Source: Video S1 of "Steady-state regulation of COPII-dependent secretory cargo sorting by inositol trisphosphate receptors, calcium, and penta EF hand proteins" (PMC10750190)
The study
The authors work with normal rat kidney (NRK) epithelial cells and ask whether IP3 receptors, cytosolic calcium and calcium-binding penta-EF-hand proteins influence export of cargo from the ER in cells under ordinary growth conditions.

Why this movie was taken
It records baseline calcium in a cell monolayer with no agonist added. The cells appear to be the control cells of the matching figure; the caption gives no details. They were loaded with FURA-2-AM and imaged with a 40x objective in still (non-perfused) DMEM with 10% serum at about 37 °C, every 3 or 4 s. Single panel: colours are a heatmap of the 340/380 excitation ratio, which rises with cytosolic calcium; no colour key or scale bar is visible in the supplied frames. The printed clock (min:s) runs from 00:00 to 19:56, although the text describes a 10 min, 150-timepoint video. A small box outline at upper right in the last frame is unexplained.

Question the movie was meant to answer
Does cytosolic calcium change over time in unstimulated cells, and if so, where and when?

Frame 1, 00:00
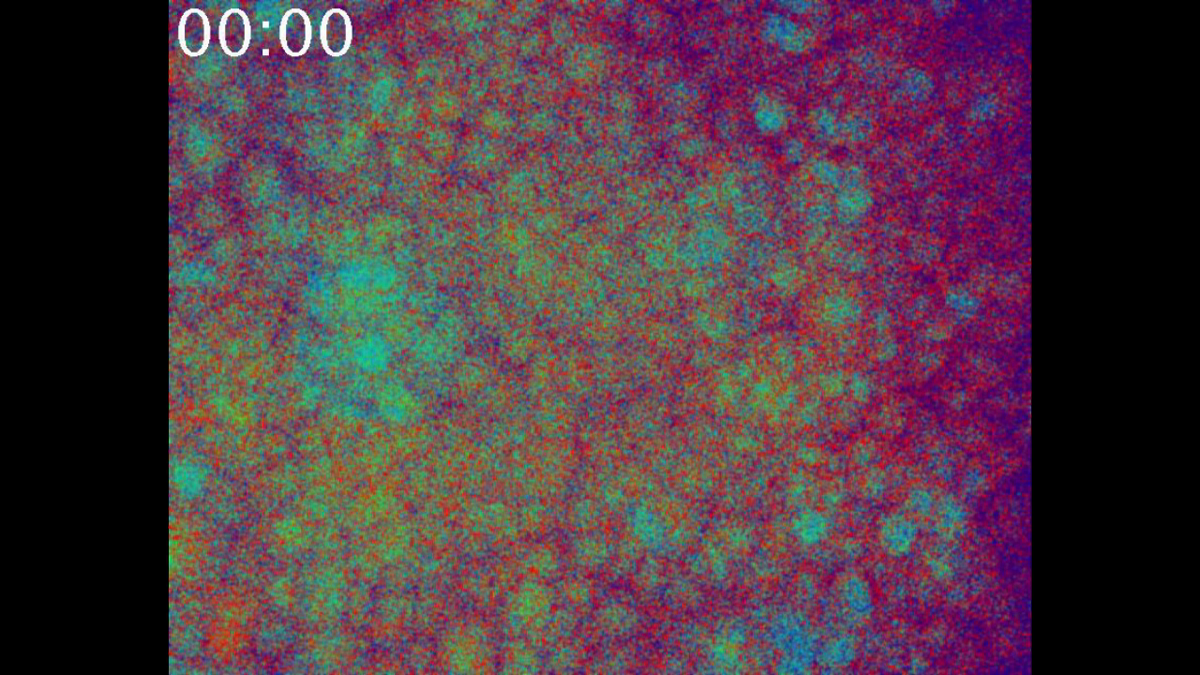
These are normal rat kidney epithelial cells in a crowded monolayer, each balancing calcium entry and ER release against extrusion and re-uptake. SERCA pumps fill the ER, while plasma-membrane pumps and exchangers expel calcium, holding the cytosol near 100 nM in typical resting cells, thousands of times below the ER lumen or medium. IP3 receptors are the release valves: IP3 made by phospholipase C, together with modest cytosolic calcium, opens them, and high calcium closes them, so a cell can fire brief spikes. Penta-EF-hand proteins such as ALG-2, which binds the COPII coat subunit Sec31A [PMC4898701], could pass such signals to ER exit sites. No agonist is added here, but the 10% serum could supply receptor ligands that keep some IP3 production going.

At this first moment most of the sheet looks quiet, with FURA-2 giving a grainy, broadly similar ratio. One cell-sized patch well below the large cluster stands a little above its surroundings, so a transient may already be in progress there. Other rounded patches and the cluster also differ from their neighbours, which may reflect different resting calcium, but also dye loading or cell thickness; in weakly loaded areas the ratio is mostly noise. One frame cannot separate a stable difference from a spike; that needs cells to change over time.

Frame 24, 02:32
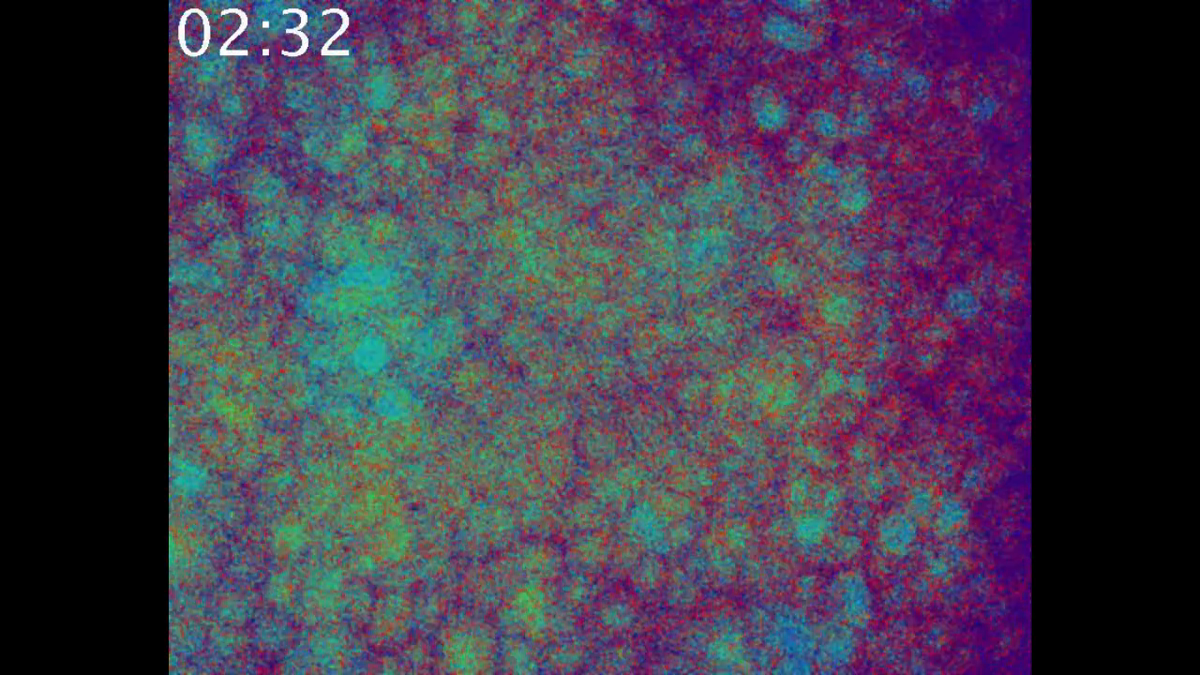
Some cells fire calcium transients without added agonist, and local groups are active together. The patch already raised at 00:00 belongs to a group below the large stable cluster; by 00:28 several of its cells and a second group beside the cluster reach the heatmap extreme, probably high calcium given their brief excursions. In the lower group the high cell shifts to adjoining cells through 00:48 as the first ones fall. By 00:52 that group is fading while more cells next to the cluster are raised, and at 01:00 the last activity lies along the cluster's edge. All are near baseline by 01:20 and remain so at 02:32.

Rise and recovery within tens of seconds fit IP3-receptor release, then SERCA re-uptake and extrusion, though calcium entry could contribute. The shift among neighbours suggests gap-junction or ATP signalling, but it covers too few cells to establish a wave; early disturbance from handling is also possible. The cluster and most rounded patches persist throughout, so they reflect stable differences, not spikes.

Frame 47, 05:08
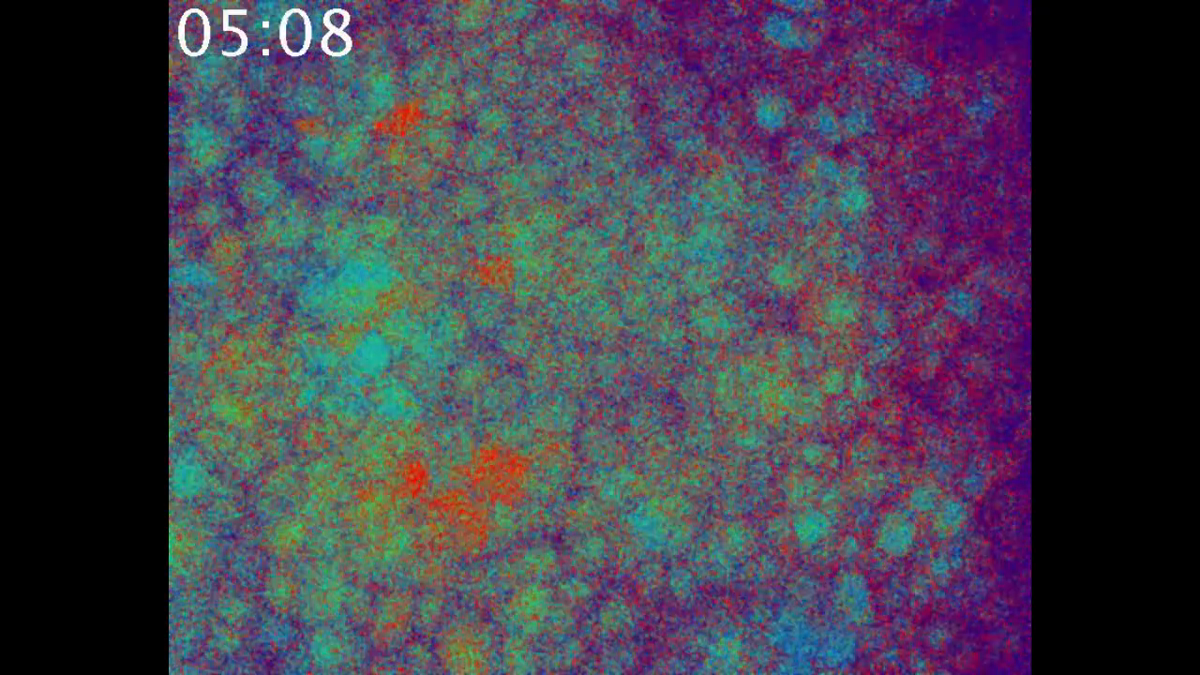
The monolayer returns to spontaneous calcium signalling after about two minutes near baseline, with activity again in neighbourhoods rather than across the whole sheet. Cells left of the stable cluster, among those that fired in the first minute, rise from 03:32, are strongly raised at 03:40 and have largely recovered by 03:52. The raised spot then shifts among adjacent cells, and one that fired at 03:40 fires again at 04:40. A second group begins below the cluster at 04:32 and grows rightward; at 05:08 one of its cells has been high since 04:40, and an adjoining area has joined. A row of cells crossing the cluster itself fires from 04:44 or so, peaks at 05:00 and is fading at 05:08, so part of the cluster can signal. Separate cells above and right of it are also high.

Re-firing of the same cells after minutes of quiet argues against one passing jolt and favours a lasting drive, perhaps low IP3 production supported by serum or by released ATP. Recruitment of neighbours fits IP3 passing through gap junctions or ATP, but the scattered cells could be firing independently. Most cells, including those on the right, show no clear transient, though weak dye signal there could hide small ones.

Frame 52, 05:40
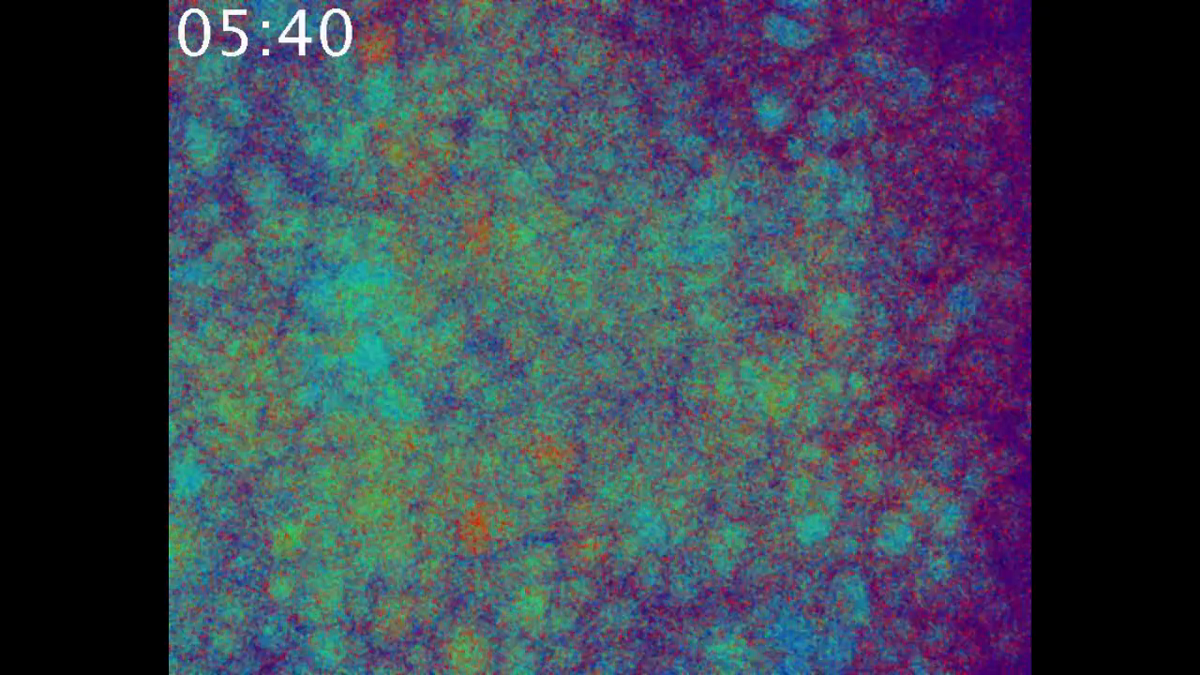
The firing cells clear their calcium while activity continues weakly at the edges of the same neighbourhoods. The group below the stable cluster is still high at 05:12 but much reduced by 05:20, and its smallest cell drops most of the way to baseline in those 8 s. The cells above and right of the cluster, and the row crossing it, fade over the same period. Such fast recovery suggests that release has largely shut off, probably by IP3-receptor closure, with SERCA and plasma-membrane extrusion then outpacing the remaining influx.

From 05:28, a cell just right of the lower group rises moderately, and so does a spot at the group's lower edge, which strengthens through 05:40. That spot was strongly raised near 04:48 and had fallen to less than half by 05:20, so it is the same place firing again within about a minute, as expected once receptors recover while IP3 is still present. A separate cell below the group gives a brief pulse near 05:28, and a weaker rise appears near the top by 05:32. Most of the sheet stays at baseline, so these pulses remain brief and local.

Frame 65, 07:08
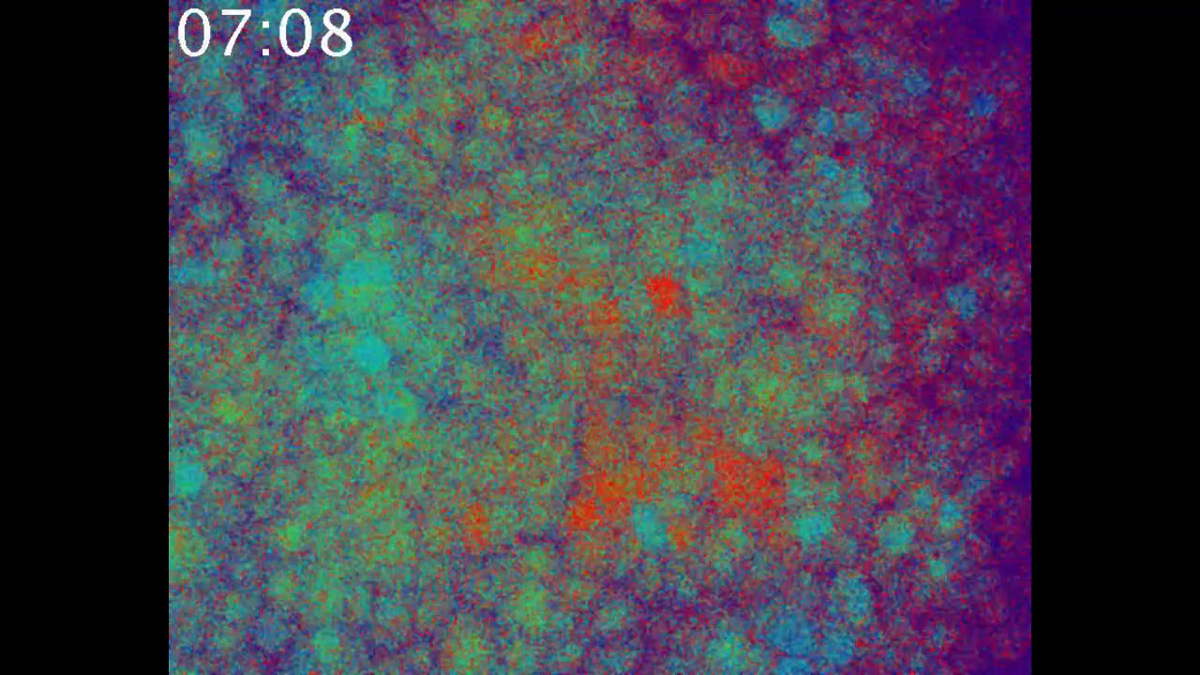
The monolayer enters a larger episode of calcium signalling, and recruitment shifts from cell to cell toward the right. The spot still raised at 05:40 strengthens at 05:48, and by 06:08 several adjoining cells fire with it, so it looks like the start of this episode as well as the tail of the last. That group declines by 06:28 while cells farther right rise, and by 07:08 a broader patch there is high. Above it, activity starts near and above the stable cluster by 06:00, then moves down and right as a weaker trail through 06:52; a separate cell beyond it is strongly raised at 07:08.

Fading behind and recruitment ahead strengthen the case for cell-to-cell coupling, probably by IP3 through gap junctions or by released ATP, with IP3-receptor closure limiting each pulse. Yet spread is not a simple front. One cell far to the right fires near 06:12, when the first group has only just become active, its upper-left neighbour follows at 06:28 to 06:32, and cells lying between them and the first group peak only at 06:48 to 07:00. The far cell also fires again at 07:00, 48 s after its first pulse, so it may be an unusually excitable cell that starts activity locally. The cluster's ratio remains stable.

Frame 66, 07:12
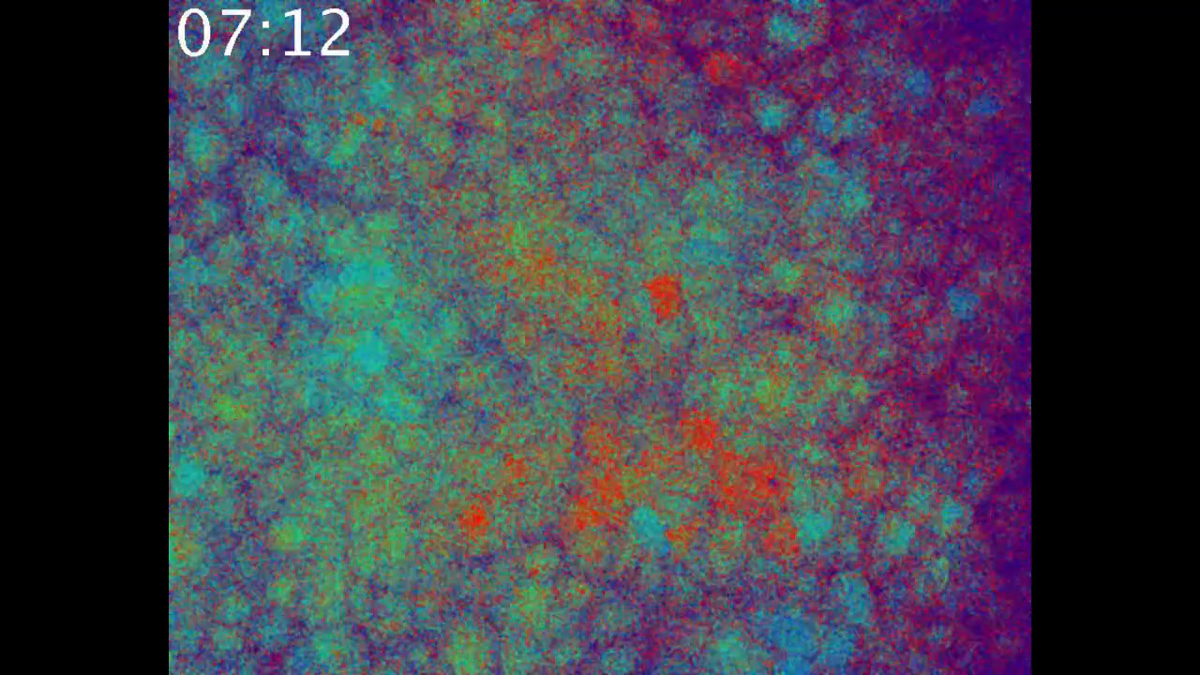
The right-hand group is still recruiting and re-firing cells at its edges while its older part starts to recover. In one 4 s step, a cell at its upper left goes from slightly raised to strongly raised; it already fired at 06:28 to 06:32, so this is its second pulse about 44 s later. Another at its lower right, next to cells that were already high, also climbs. The left part of the patch meanwhile weakens and breaks up. A rise this fast suggests regenerative release, with calcium helping to open more IP3 receptors until they close and SERCA catches up.

Recruitment is not simply rightward: well to the left, the site that began this episode near 05:48 has recovered and now fires again, which a single advancing front would not explain. Repeated pulses from excitable sites plus local coupling fit better. The isolated cell above the group stays high as the weak trail beside it fades, so pulses differ in timing. One rounded, low-ratio cell amid the firing cells does not respond; it may be uncoupled, unhealthy or poorly reporting.

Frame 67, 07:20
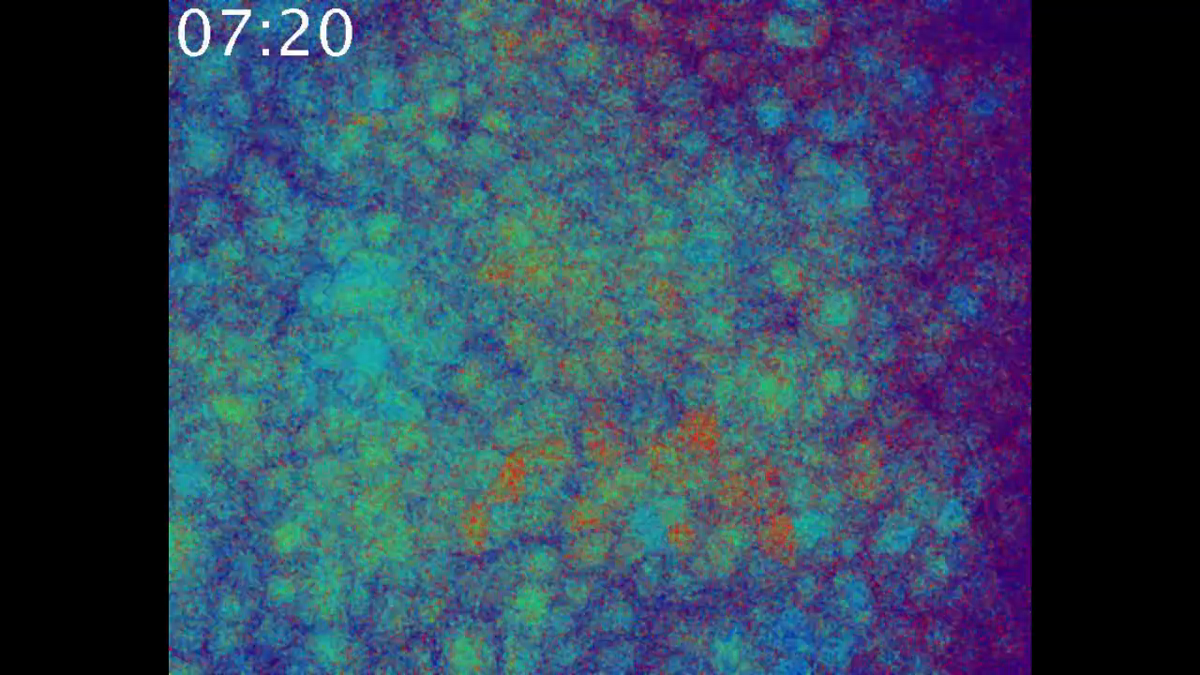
Cells that fired earlier in the right-hand group are clearing calcium while a few others go on rising. The whole field shifts to a lower ratio in this view, which is more likely illumination or background than calcium, so only differences from the surrounding sheet are safe to read. By that measure the isolated cell above the group and the patch left of the unresponsive rounded cell still fall close to resting level, and the group's broad centre loses about half its elevation. The cell at the upper left starts down from its second pulse, while the one at the lower right keeps rising. Such unequal timing fits each cell running its own brief pulse: IP3 receptors close, then SERCA and plasma-membrane pumps outpace the remaining leak and influx.

To the left, the site that re-fired at 07:12 weakens and the cell beside it, up and to the right, rises, with a weaker strip extending beyond. The same two cells fired in this order in earlier rounds, near 04:48 then 05:00, and near 05:48 then 06:12. A repeated order along one path makes chance independent firing less likely and favours IP3 passing through gap junctions or locally released ATP.

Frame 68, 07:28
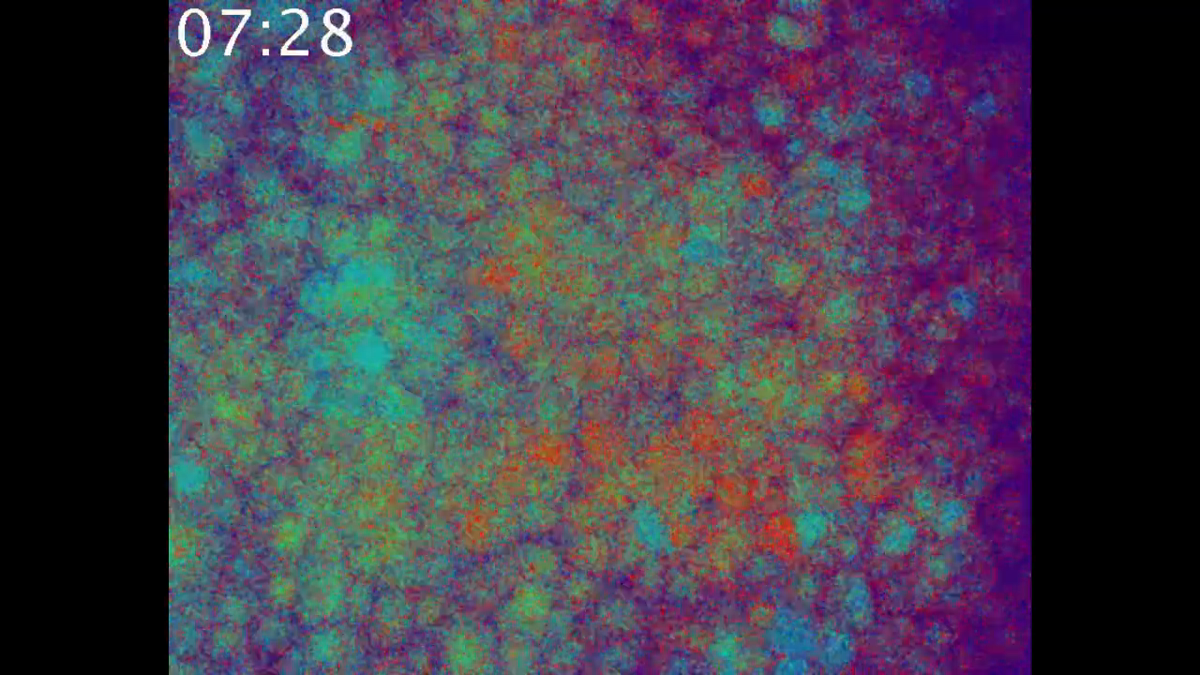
The right-hand group is still signalling, with its active cells shifting rather than all recovering. The whole field's ratio swings back up within 8 s, a sheet-wide reversal too fast to be calcium, so cells must again be compared with their surroundings. On that basis the isolated cell above and the patch left of the rounded cell remain near rest, so their recovery was real, while the group's centre stays moderately raised.

The cell that rose beside the left-hand site at 07:20 fades despite the upward shift, while the weaker strip ahead of it becomes a distinct raised cell. All three positions have now fired in sequence, about 8 s apart, as they did in a looser form in the previous rounds. Recovery behind and recruitment ahead along a repeated path again fit coupling by IP3 or ATP. A cell at the group's far right edge also goes from weakly to strongly raised, and the lower-right cell is at its highest so far, probably still releasing ER calcium. A small, separate spot well above the group rises too, perhaps independently. Rounded low-ratio cells directly beside firing ones still do not respond.

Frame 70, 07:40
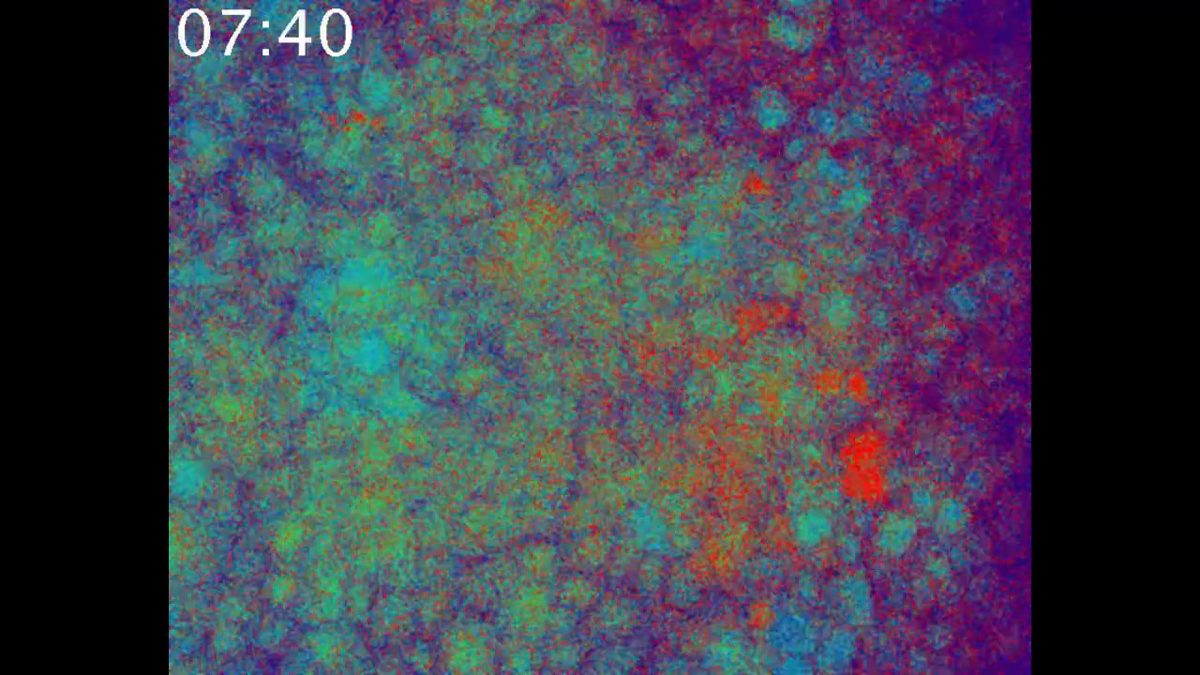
The calcium activity has moved to the outer right edge of the responding region while cells recruited earlier recover. The far-right cell, or touching pair, climbs from raised to the heatmap extreme by 07:40, and the two small cells just above it also strengthen. Farther up and left, a cell near baseline at 07:32 is strongly raised by 07:40. The late-joining lower-right cell has largely faded by 07:32, as have the cells on the group's left, while its centre and a patch along its lower edge stay only moderately raised.

Because cells rise and fall in opposite directions, a field-wide shift cannot explain this. Recovery behind and recruitment at the edge again favour coupling, with IP3-receptor closure and calcium removal ending each pulse. The far-right rise builds over about 12 s, perhaps as IP3 accumulates or more receptors open. Cells with little response lie between the firing ones, so spread remains patchy, and the rounded low-ratio cells still stay out of it.

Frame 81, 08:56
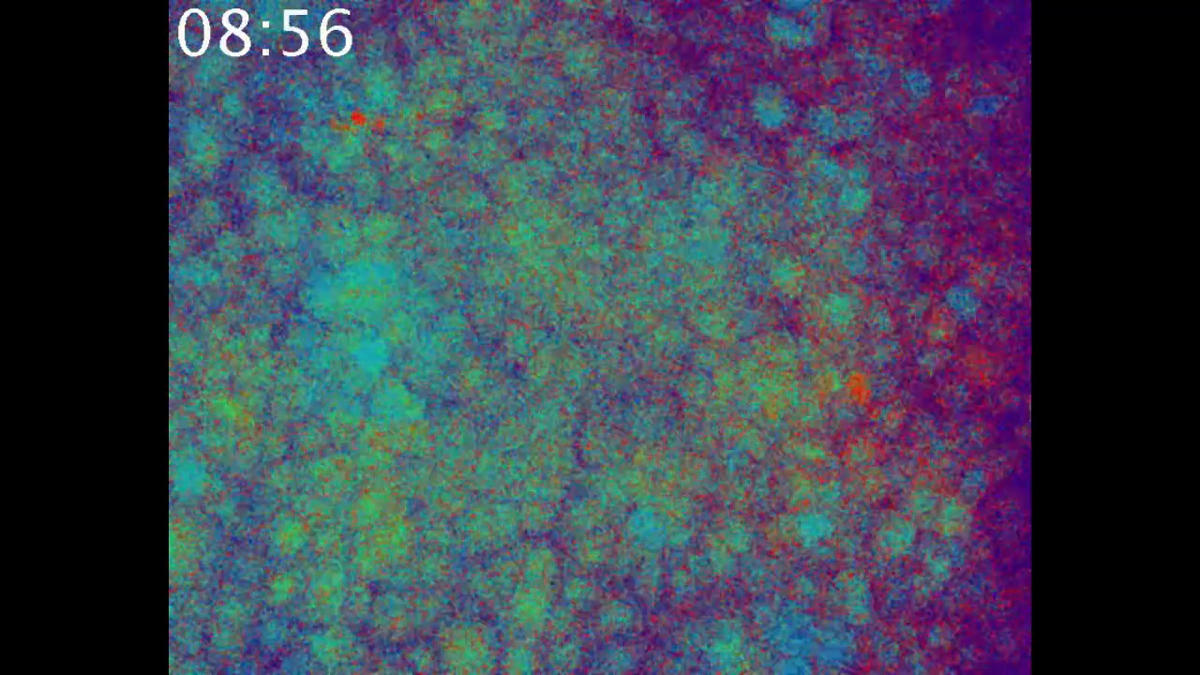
The right-hand group winds down over this interval, but first several of its cells fire again and others join late. The far-right pair falls from the heatmap extreme to a modest ratio by 07:56, climbs again by 08:16 to 08:28, and is near baseline at 08:56. The cell that fired at 06:12 and 07:00 fires a third time at 07:48, and the lower-right cell that was high at 07:28 does so again near 08:08 to 08:16. Pulses about 45 s apart in separate cells suggest a shared recovery time: IP3 receptors reopen while IP3 is still present and the ER has kept or regained enough calcium to release. The two small cells above the pair peak from 07:56 to 08:08 and fade, and one of them fires again at 08:48 and is still raised at the end.

One rounded, low-ratio cell at the lower right rises from 08:16, peaks at 08:36 and recovers by 08:56, so a low ratio and rounded shape do not by themselves mark an unresponsive cell, though its similar neighbour stays silent. An elongated cell in the group's centre fires from about 07:56 to 08:20, and cells in the weakly loaded right margin fire singly, so that area was not simply inactive. The outward shift fits coupling, but the repeats and scattered pulses mean that each cell's own excitability also matters.

